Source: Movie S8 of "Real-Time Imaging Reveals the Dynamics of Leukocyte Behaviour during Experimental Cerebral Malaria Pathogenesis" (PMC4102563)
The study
The authors use 2-photon intravital microscopy in living, anaesthetised mice to follow white blood cells in brain blood vessels during experimental cerebral malaria (Plasmodium berghei ANKA), and inject labelled antibodies to identify the cell types.

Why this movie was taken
It is a test of one of the antibodies outside the brain, in the ear skin (dermis) of an uninfected Lysozyme-GFP mouse, whose GFP-marked leukocytes appear green. Alexa647-conjugated anti-Ly6C antibody (5 µg, shown in red) was injected intravenously one hour before recording; red and green overlap appears orange to yellow. White lines mark the blood vessels. Single x-y plane over time, one panel. The printed clock (hh:mm:ss) runs from 0 to 13.5 s, about 0.1 s per distinct frame, although the methods give 1 frame per second for imaging, so real speed is uncertain. The printed scale bar is 100 µm, but it makes the cells look unusually large and may be miscalibrated.

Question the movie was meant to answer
Do the green cells in these skin vessels take up the Ly6C antibody, what does any staining look like, and how do the cells move?

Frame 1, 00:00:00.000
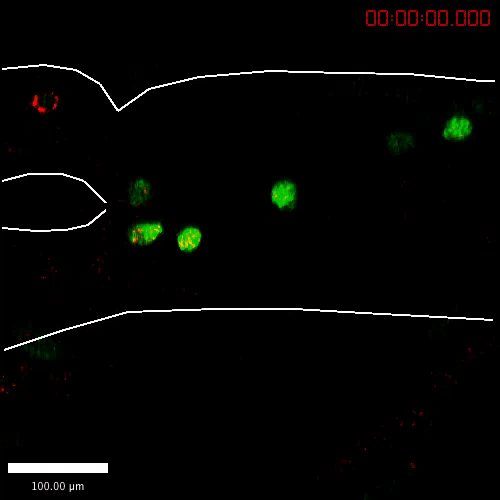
The system is a dermal blood vessel, probably a venule because branches seem to join a wider trunk, carrying leukocytes in an uninfected mouse. The lysozyme promoter drives GFP in myeloid cells. In this reporter line, neutrophils are generally brightest and monocytes dimmer, although a cell partly outside the optical plane also looks dim. Skin venules are known to support selectin-dependent rolling even without infection, so cells near the wall may roll, adhere, or pass freely in the flow.

Ly6C is a surface protein, high on inflammatory monocytes, lower on neutrophils, and also found on some lymphocytes and endothelium. The experiment asks which cells captured the circulating antibody during the past hour.

At the start, several rounded GFP-positive leukocytes occupy the trunk, and some already carry antibody. Two near the branch point have scattered Ly6C patches overlapping GFP, while the brightest cells farther along carry little. Such patches suggest clustered or internalised antibody, but one plane cannot separate membrane from vesicles. In the upper branch, a nearly GFP-negative cell has a broken Ly6C rim, as expected for surface labelling; it could be a lymphocyte or a GFP-low monocyte. Sparse specks outside the outlined vessel may be endothelial labelling or background. A single frame cannot reveal who is moving.

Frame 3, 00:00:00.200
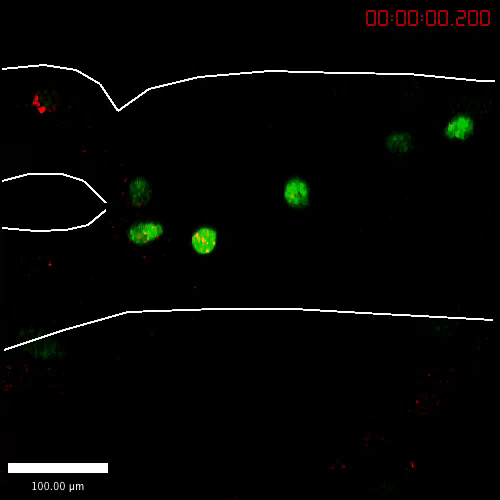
Two GFP-positive leukocytes are now rolling along the vessel, while their neighbours hold firm. The round, Ly6C-patched cell just past the branch point and the bright cell ahead of it each advance about half a cell diameter, away from the branches and into the trunk. Flow from branches into a trunk strengthens the case for a venule. Even with the uncertain frame rate, this is far slower than free blood flow, so transient bonds, probably selectin-ligand, are likely braking them against shear. The trailing cell covers most of its distance in the first half of the interval, while the leader moves evenly; uneven bond release could explain this, but two steps prove little.

The elongated cell and its dim neighbour stay put, as does the Ly6C-rimmed cell in the branch, suggesting firmer adhesion. Antibody-bearing cells are thus found both rolling and stationary. Ly6C patches shift on the trailing roller, as rotation would produce, but similar flicker on stationary cells prevents reading it as rotation.

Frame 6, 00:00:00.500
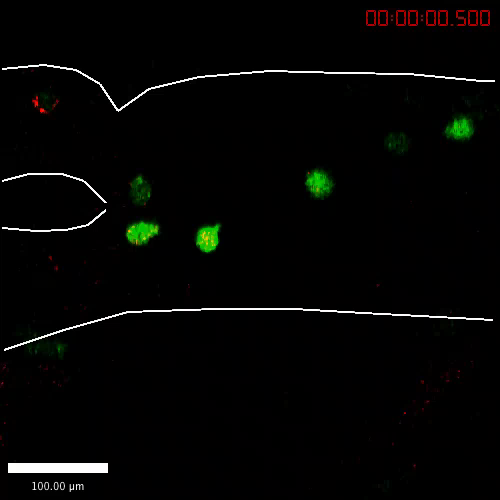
The Ly6C-patched cell has nearly stopped rolling and is changing shape, while the leader keeps advancing. After a small first step, the patched cell stays almost in place and puts out a nub on its downstream, upper side, first as a slight point and then as a distinct knob. Slowing followed by protrusion fits a leukocyte moving from rolling to firm adhesion, in which, as known from other work, integrins hold and actin drives a pseudopod. A flow-drawn membrane extension is also possible. An actin-driven nub would fit about 1 s per frame better than 0.1 s.

The leader travels nearly one cell diameter obliquely downstream, most of it in the middle step, so its rolling is also uneven, probably as bonds form and break. The elongated cell stays adherent with a lobed downstream end. The other leukocytes hold position, and Ly6C labelling remains patchy on the arresting cell and sparse on the leader.

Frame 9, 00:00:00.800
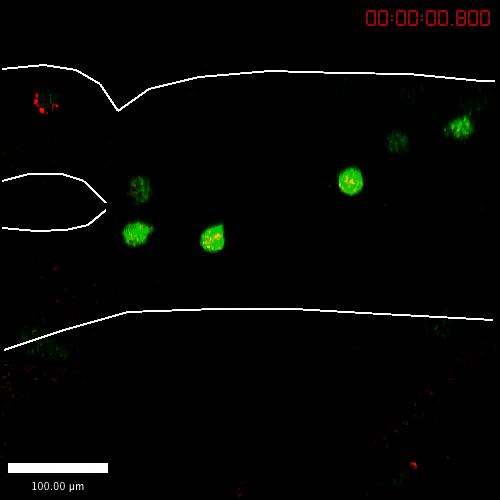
The leading leukocyte keeps rolling while the Ly6C-patched cell stays largely arrested, so the two behaviours persist side by side. The leader advances just over one cell diameter in fairly even steps, which fits bonds being formed and broken at a steadier pace. It also becomes rounder and brighter, and Ly6C patches appear across it late on. It is probably turning or entering the optical plane, since GFP expression cannot change this quickly; my earlier reading that it carries little antibody was therefore premature.

The patched cell holds for two steps, then shifts slightly downstream as its knob broadens into a pointed corner. The body moves farther than the tip, as if flowing into the protrusion, though shear or rotation could look similar.

The elongated cell draws in its downstream lobe by about a quarter of its length, while its upstream edge advances against the flow by about an eighth; its neighbours stay put. Passive drift would not move that edge upstream, so the cell is probably retracting and beginning to crawl on integrin adhesions.

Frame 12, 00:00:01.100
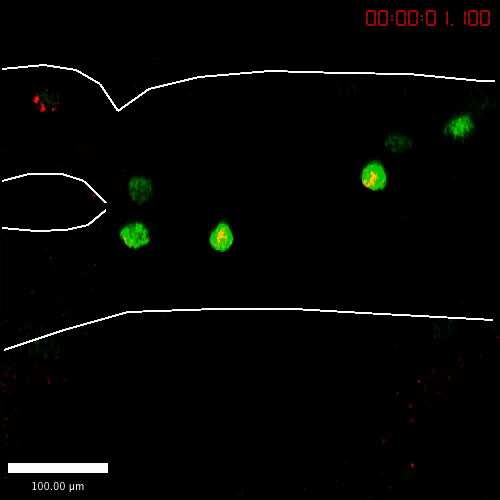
The vessel wall is still braking these two leukocytes to different degrees. The leader rolls on steadily for almost one cell diameter, as expected if new bonds form about as fast as old ones break, and it draws close to the dim stationary cell. The Ly6C-patched cell creeps about a third of a diameter in shrinking steps, so my "largely arrested" was too strong; slow rolling fits better.

The patched cell's pointed end barely moves while its body slides downstream beneath it, turning the cell into a teardrop. That weakens the idea of the body flowing into a leading pseudopod; a lagging adhesive tether, or rotation of the whole cell, is at least as likely.

In both rollers, the Ly6C patches gather into a central or off-centre cluster. Antibody capping is possible, but turning through the optical plane is simpler over so few frames. The elongated cell loses its downstream lobe and rounds up, but its upstream edge also creeps a little farther against the flow. Since the start that edge has advanced by about a third of the cell's length. Retraction alone would leave it fixed, so slow crawling, or the whole cell being drawn upstream on its adhesions, fits better.

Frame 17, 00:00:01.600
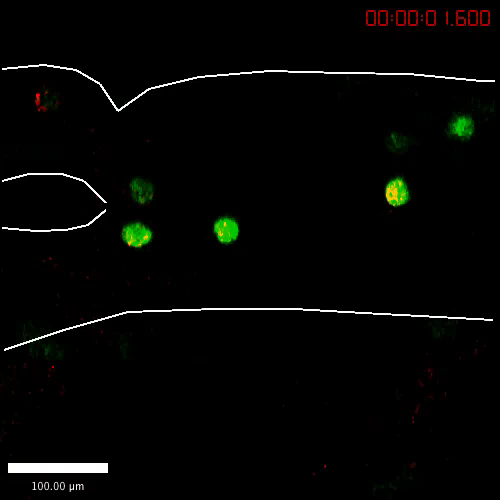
The leader's grip on the vessel wall has become intermittent. It slows to small steps while passing the dim stationary leukocyte, then slips about half a diameter in the last step, angling away from that cell. This stop-and-go fits rolling bonds that briefly outlast the flow's pull and then fail together. Contact or disturbed flow near the dim cell could also deflect it, though no touching is visible in this plane.

The Ly6C-patched cell loses its point and rounds up while moving about a third of a diameter, more across the flow than along it, toward the side where the point had been. Shear alone explains this poorly; the body probably drew into or reabsorbed the extension, partly reviving the pseudopod idea, although turning remains possible.

Ly6C patches spread on the leader and shrink on the patched cell, so the earlier clusters were not stable caps; rotation or focus fits better. The other leukocytes remain adherent, sharing only a slight drift.

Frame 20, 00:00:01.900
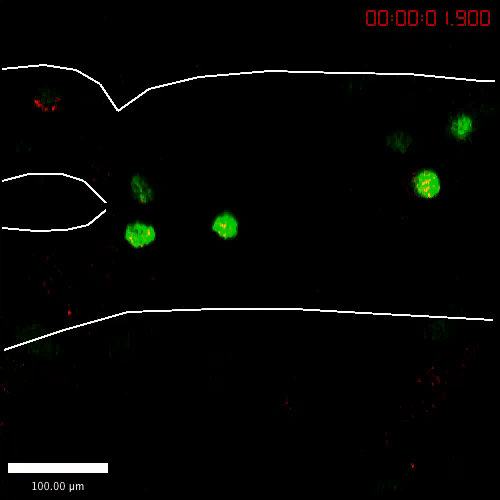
The leader is slipping free again and rolling, while the Ly6C-patched cell behind it makes no headway. The leader advances just over one cell diameter in gradually shortening steps, as if new bonds are progressively braking it after the release. Its path bends toward the side of the vessel where the dim leukocyte sits, so my suggestion that this cell deflected it now looks weak. In the last two frames, faint Ly6C specks lie just outside the leader's trailing edge. They could be labelled membrane drawn into a tether, as known from rolling neutrophils, but motion between channel readings or background could produce them too.

The patched cell stays round and shifts only slightly across the flow, which supports arrest over slow rolling for now, though a pause between bond failures looks identical.

The Ly6C rim on the upper-branch cell moves from its upstream side to its lower edge while the cell stays in place. Turning or a small focus change is likelier than new antibody uptake.

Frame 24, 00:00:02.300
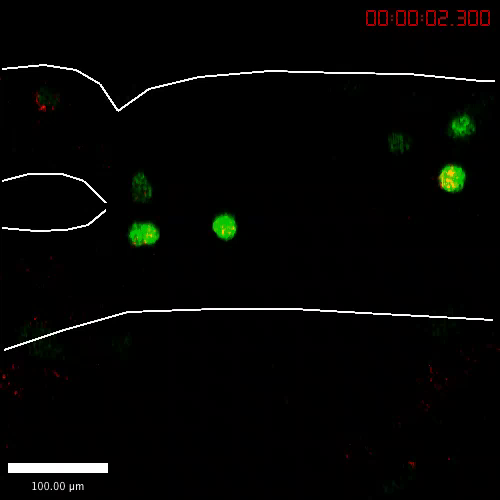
The leader is still rolling, but its bonds are braking it unevenly. It covers just under one cell diameter, slowing at first and then taking its longest step last, while again edging toward the dim cell's side of the vessel. Bonds that strengthen briefly and then give way would produce this rhythm. Ly6C patches now overlap more of its GFP, as expected if it is turning or passing through the optical plane; new binding in so few frames is unlikely. Ly6C specks recur at its trailing edge, which weakens random background as the cause, but without a continuous strand they could still be motion between channels, not a tether.

The Ly6C-patched cell stays round and in place, further supporting arrest. The elongated cell creeps downstream by about an eighth of its length, with both ends advancing while its neighbours hold, so its adhesion is yielding slowly or it is crawling. On the upper-branch cell, the Ly6C rim returns toward the upstream side, so its earlier shift was probably flicker or wobble.

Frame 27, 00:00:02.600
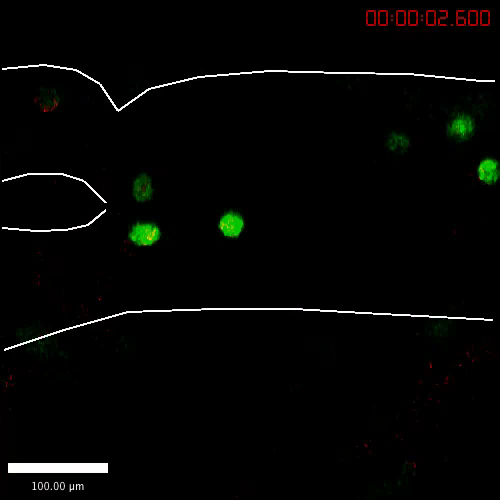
The vessel wall is losing its hold on both mobile leukocytes, though to very different degrees. The leader rolls nearly one and a half cell diameters, its longest step in the middle, and reaches the edge of the field. It passes a bright adherent leukocyte that stays in place, so differences in adhesion strength, or in depth within the vessel, probably separate the two.

The Ly6C-patched cell is moving again. It barely shifts at first, then creeps downstream by about a quarter of a diameter while staying round. I overread its pause as arrest; slow, intermittent rolling fits better.

On the leader, broad Ly6C overlap shrinks toward the trailing side and becomes sparse, as turning or a focus change would produce; rapid antibody loss is unlikely. Specks stay just behind it as it moves, arguing further against random background, but a tether and motion between channels both remain possible. The elongated cell's earlier creep does not continue, and the other adherent cells hold.

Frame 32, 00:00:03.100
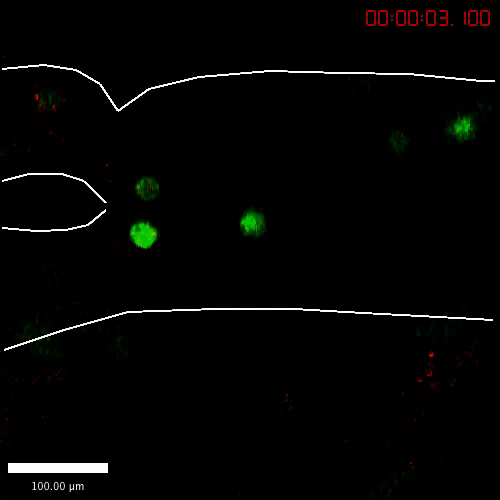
The Ly6C-patched cell is rolling again and speeding up, so its adhesive brakes are probably failing faster than new bonds form. It covers about three-quarters of a cell diameter downstream, starting with small steps and ending with steps over half as long again, while staying round. The leader, still moving, has left the field, so whether it ever arrested cannot be known.

As it accelerates, the patched cell's GFP becomes uneven and dimmer at the edges, and its Ly6C patches nearly vanish. Turning or lifting partly out of the plane could do this. The elongated cell, which has not moved, also ends with few patches, so the change is not a signature of rolling, and flicker contributes.

The stationary cell in the upper branch has by now lost about nine-tenths of its starting Ly6C rim signal, while its faint GFP is unchanged. A focus shift would have altered both, so bleaching of the antibody dye is likelier; shedding or internalisation is possible.

The elongated cell draws in its downstream end and rounds up in place. Its dim neighbour rounds too, but creeps about a fifth of a diameter downstream. That is slow yielding of its bonds or crawling; tissue drift would have moved both cells.

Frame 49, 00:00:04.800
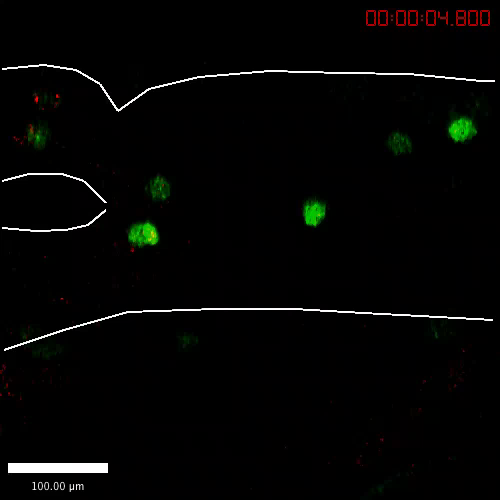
The Ly6C-patched leukocyte slips faster, then is braked again, so its acceleration was not release into the flow. Its pace first rises to nearly half a diameter per frame about 0.3 s into the interval, as it angles across the vessel. It then falls in two stages with a brief hesitation between them. After just over two diameters the cell is almost motionless for the last half second; new bonds probably outpace broken ones, though firm arrest is unproven. Its GFP dims by about a third around the slip and recovers as it stops, as if it lifted partly out of the plane when less closely held. Its Ly6C patches remain almost invisible even after GFP brightens, so a single frame is a poor test of antibody capture.

The elongated cell pushes out a new downstream knob that broadens into a lobe while its upstream edge stays anchored. Regrowth at the same end favours actin-driven probing by an adherent cell, though an overlapping second cell could look similar. Its dim neighbour slips about half a diameter, mostly early, then holds.

Late on, a GFP-positive leukocyte appears in the upper branch, probably delivered by flow or rising into the plane. Ly6C marks its upstream side, with specks beyond, resembling the leader's trailing specks; a tether and motion between channel readings both remain possible.

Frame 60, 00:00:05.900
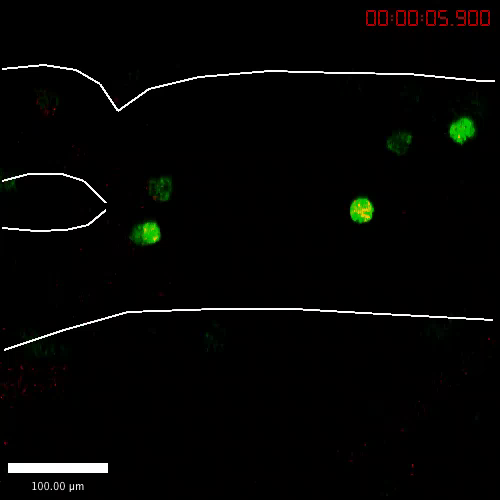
The Ly6C-patched leukocyte stays braked at first, then breaks free and rolls again. It barely moves for nearly half the interval, then travels about two cell diameters downstream in lengthening steps, more than half of that in the last one. Its bonds are probably failing faster than they re-form. A dim GFP-positive body just outside the drawn lower wall also speeds up late in the same direction, so a shared rise in flow could contribute; tissue motion would have moved the adherent cells too.

Abundant Ly6C patches return on the roller in the final frame. The antibody was therefore probably retained, with turning or focus hiding it.

The new upper-branch leukocyte moves downstream, shows strong Ly6C along its upstream side, then fades from that position. The elongated cell keeps its downstream lobe while its upstream part dims, as contents shifting forward, an overlapping cell or a focus change could produce. Its dim neighbour and the distant adherent leukocytes hold.

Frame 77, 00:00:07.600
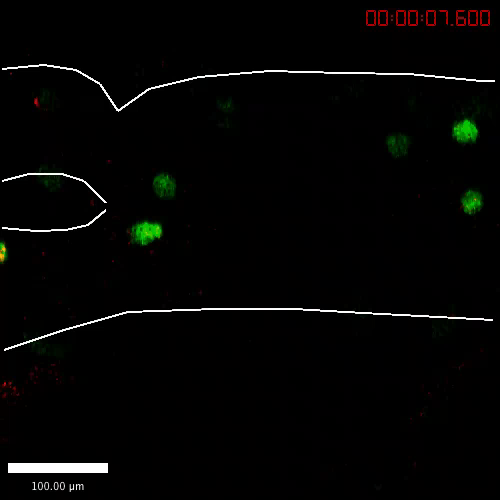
The Ly6C-patched leukocyte is being braked again after its latest release. It covers roughly four cell diameters downstream, with early steps two to three times longer than late ones, but it never stops. New bonds are probably slowing it without overcoming the flow, which fits stop-and-go rolling better than arrest. The bright adherent leukocyte and its dim neighbour near its path barely move.

On the roller, Ly6C first gathers on the trailing side, then specks lie outside that edge, and later only sparse patches remain. The specks reach farthest, almost half a diameter behind, once the cell has already slowed. A delay between channel readings would place them farthest at the fastest step, so labelled trailing membrane gains support, although no continuous strand is visible.

The elongated cell becomes compact, then extends its downstream lobe again, supporting repeated probing by one adherent cell. A dim leukocyte creeps along the island's upper outline, so that drawn wall is only approximate here. Another dim leukocyte leaves the upper branch and travels into the trunk near its upper wall, faster on average than the labelled roller and so less firmly held. At the end, a strongly Ly6C-labelled, GFP-positive leukocyte enters through the lower branch, showing that antibody-bearing cells are still arriving.

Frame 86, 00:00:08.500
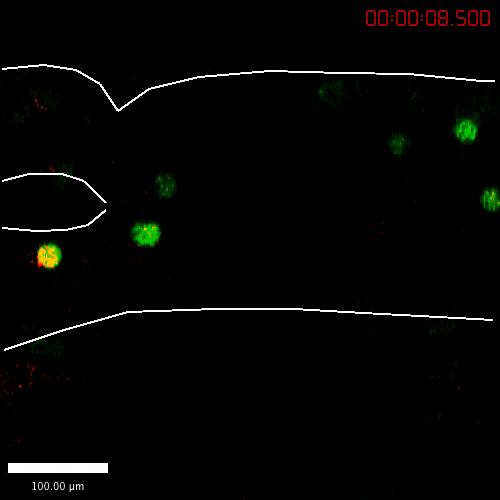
The vessel wall is now slowing a newly arrived, strongly Ly6C-labelled leukocyte that rolls through the lower branch toward the trunk. It travels about two cell diameters in uneven steps, probably as adhesive bonds form and break. Ly6C begins as coarse patches and ends overlapping most of its GFP, far more than on the adherent cells nearby. Leukocytes therefore differ in visible antibody load, consistent with a Ly6C-high monocyte, but its bright GFP leaves a neutrophil possible. The adherent cells have also lain under the laser throughout, so bleaching may exaggerate the difference.

Ly6C specks lie along its upstream edge even after small steps. That weakens channel lag further and favours trailing labelled membrane, though no continuous tether is visible.

The earlier patched roller slows over most of a diameter, then stalls at the field edge. Meanwhile, a dim GFP-positive cell near the upper wall covers nearly four diameters and speeds up late, so falling flow is unlikely to explain the stall; local adhesion fits better. The elongated cell again draws in its downstream lobe while staying anchored.

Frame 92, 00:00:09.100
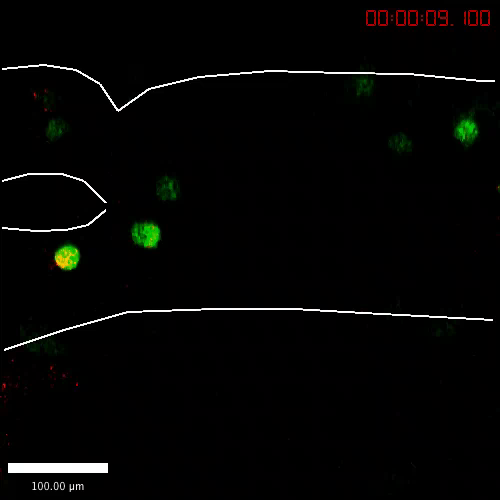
The newly arrived, Ly6C-rich leukocyte is being braked harder by the vessel wall. It rolls only about three-quarters of a diameter, roughly half its earlier pace per step, before its last steps lengthen as bonds probably begin to fail. Its Ly6C concentrates on the upstream and lower side, leaving the downstream edge mainly GFP-positive. This could be uneven surface antibody, perhaps drawn rearward. The trailing specks persist but are faintest after the longest step, so neither channel lag nor a stretching tether explains them well.

The earlier patched roller sits nearly still at the field edge, then moves out of view, so its stall was another pause and not lasting arrest. The cell near the upper wall advances about one and a third diameters, slower than before.

In the upper branch, a GFP-dim leukocyte with little Ly6C brightens while moving downstream, probably rising into the plane. The Ly6C-rimmed cell beside it holds, as does the elongated cell, which stays compact without regrowing its lobe.

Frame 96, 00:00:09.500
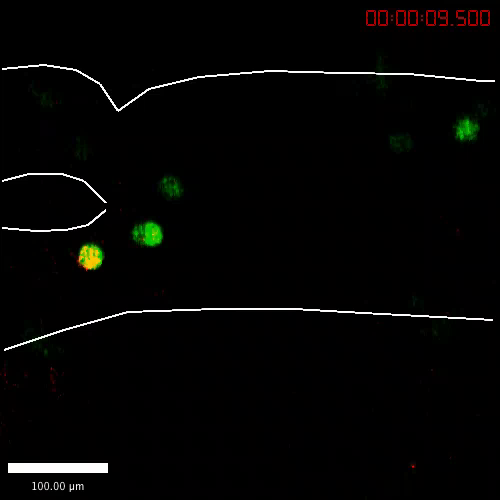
The vessel wall is losing some of its hold on the Ly6C-rich leukocyte, which rolls almost one diameter, its steps roughly doubling before easing slightly at the end. The GFP-dim upper-branch leukocyte also jumps downstream mid-interval, then fades almost in place as if leaving the plane. The upper-wall cell does not quicken; it keeps a similar or slightly slower pace as it dims. A vessel-wide rise in flow is therefore a poor explanation here, and local bond failure fits better.

The Ly6C-rich cell keeps broad antibody overlap despite moving. The upstream specks reach out after its smallest step, almost vanish as it speeds up, then return close to the edge. Neither channel lag nor a steadily stretching tether predicts that order; small labelled membrane projections turning in and out of the plane might.

The elongated cell now looks split, with a bright, round downstream part and a dimmer upstream part behind a faint seam. Its upstream and downstream edges shift together by only a small fraction of its length, so neither part is clearly moving past the other. Two overlapping leukocytes could look like this, but so could one adherent cell with part of its body tilted out of the plane.

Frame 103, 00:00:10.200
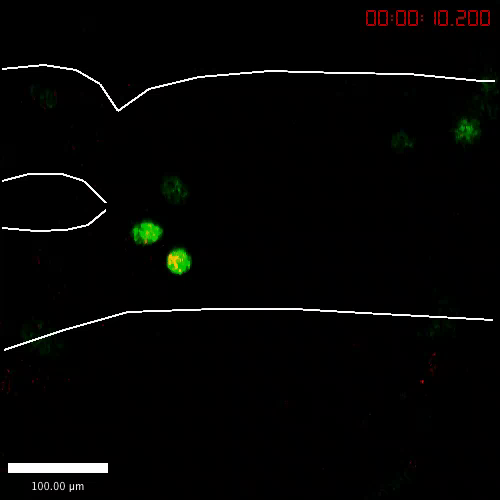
The vessel wall first brakes the Ly6C-rich leukocyte, then loses its grip. The cell creeps about three-quarters of a diameter over four frames, then slips roughly 1.4 diameters in a single frame, passing close beside the elongated cell, which stays anchored. It slows briefly before lengthening its stride again. The faint cell along the upper wall roughly quadruples its pace at almost the same moment, while adherent cells hold. A shared surge of flow therefore probably contributes, pulling harder on bonds that then fail together.

Ly6C overlaps nearly the whole roller while it is slow, with dense specks along its upstream and lower edge. During the slip a few specks lie farther behind, and within two frames they are gone; GFP then dominates and Ly6C is reduced to an upstream cluster. Turning or a focus change could do this, but so could rupture of load-bearing membrane. In flow chambers, neutrophils trail membrane tethers whose breakage releases a forward jump (PMC4928115). No strand is resolved here, so that remains a guess.

The elongated cell's seam fades and its two parts merge into one compact body without the downstream half advancing. That again favours one adherent cell changing shape. Its dim neighbour dims further and creeps about a fifth of a diameter.

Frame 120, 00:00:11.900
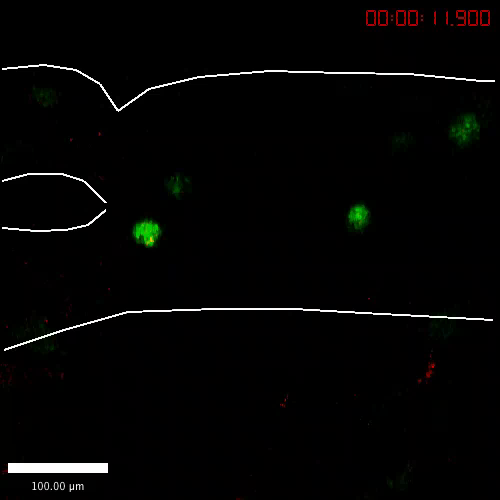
The vessel wall keeps a fairly even hold on the Ly6C-rich leukocyte, then loses it. After a slightly faster start, the cell rolls a little under four diameters at a nearly steady pace, consistent with balanced bond formation and breakage. It then covers just over three more in the last few frames, nearly tripling its average pace in uneven bursts while drifting across the vessel. Sudden bond failure or entry into faster flow could explain this, and the adherent cells hold, so tissue motion cannot.

Its Ly6C becomes almost invisible and its GFP dims before that slip, then GFP partly recovers. The wall probably carried it through the optical plane, so earlier comparisons of antibody load between cells, and the monocyte hint, deserve less weight.

The elongated cell bulges downstream, then rounds up with its bulge on the lower side, still anchored. Outside the vessel, Ly6C specks recur in fixed places, favouring real tissue structures, perhaps labelled endothelium or autofluorescence, over random noise.

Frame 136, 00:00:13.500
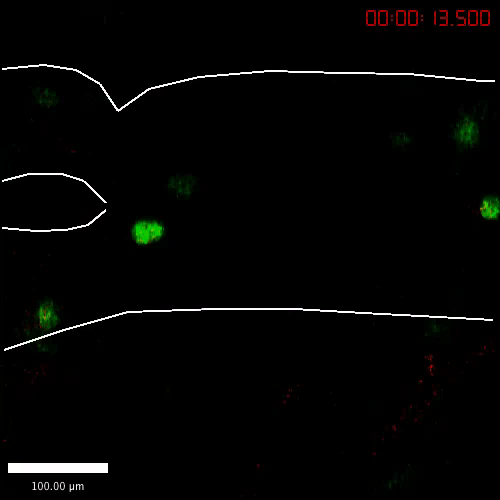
The vessel wall recovers its hold on the Ly6C-rich leukocyte after the slip. The cell travels about five diameters, slowing to roughly a third of its initial pace, then quickens slightly as it reaches the field edge. New bonds are probably re-braking it, while the adherent cells nearby hold.

Its Ly6C returns in clusters mostly on the upstream side, so the antibody was retained. A few specks appear behind it on and off, even at its slowest, which further weakens channel lag. Full rolling should carry patches around the cell, so my repeated appeals to turning look too strong; rear-concentrated labelled membrane may contribute, though sampling is sparse.

Another GFP-positive leukocyte enters the lower branch and rolls beside the wall at a modest pace, then dims as if leaving the plane. It carries Ly6C patches, but the specks around it lie on several sides among background specks, so they say little about trailing membrane. The elongated cell extends downstream again without detaching, supporting one probing cell. Outside the vessel, Ly6C specks still mark the same slanting band, as they have throughout, possibly the endothelium of another vessel.

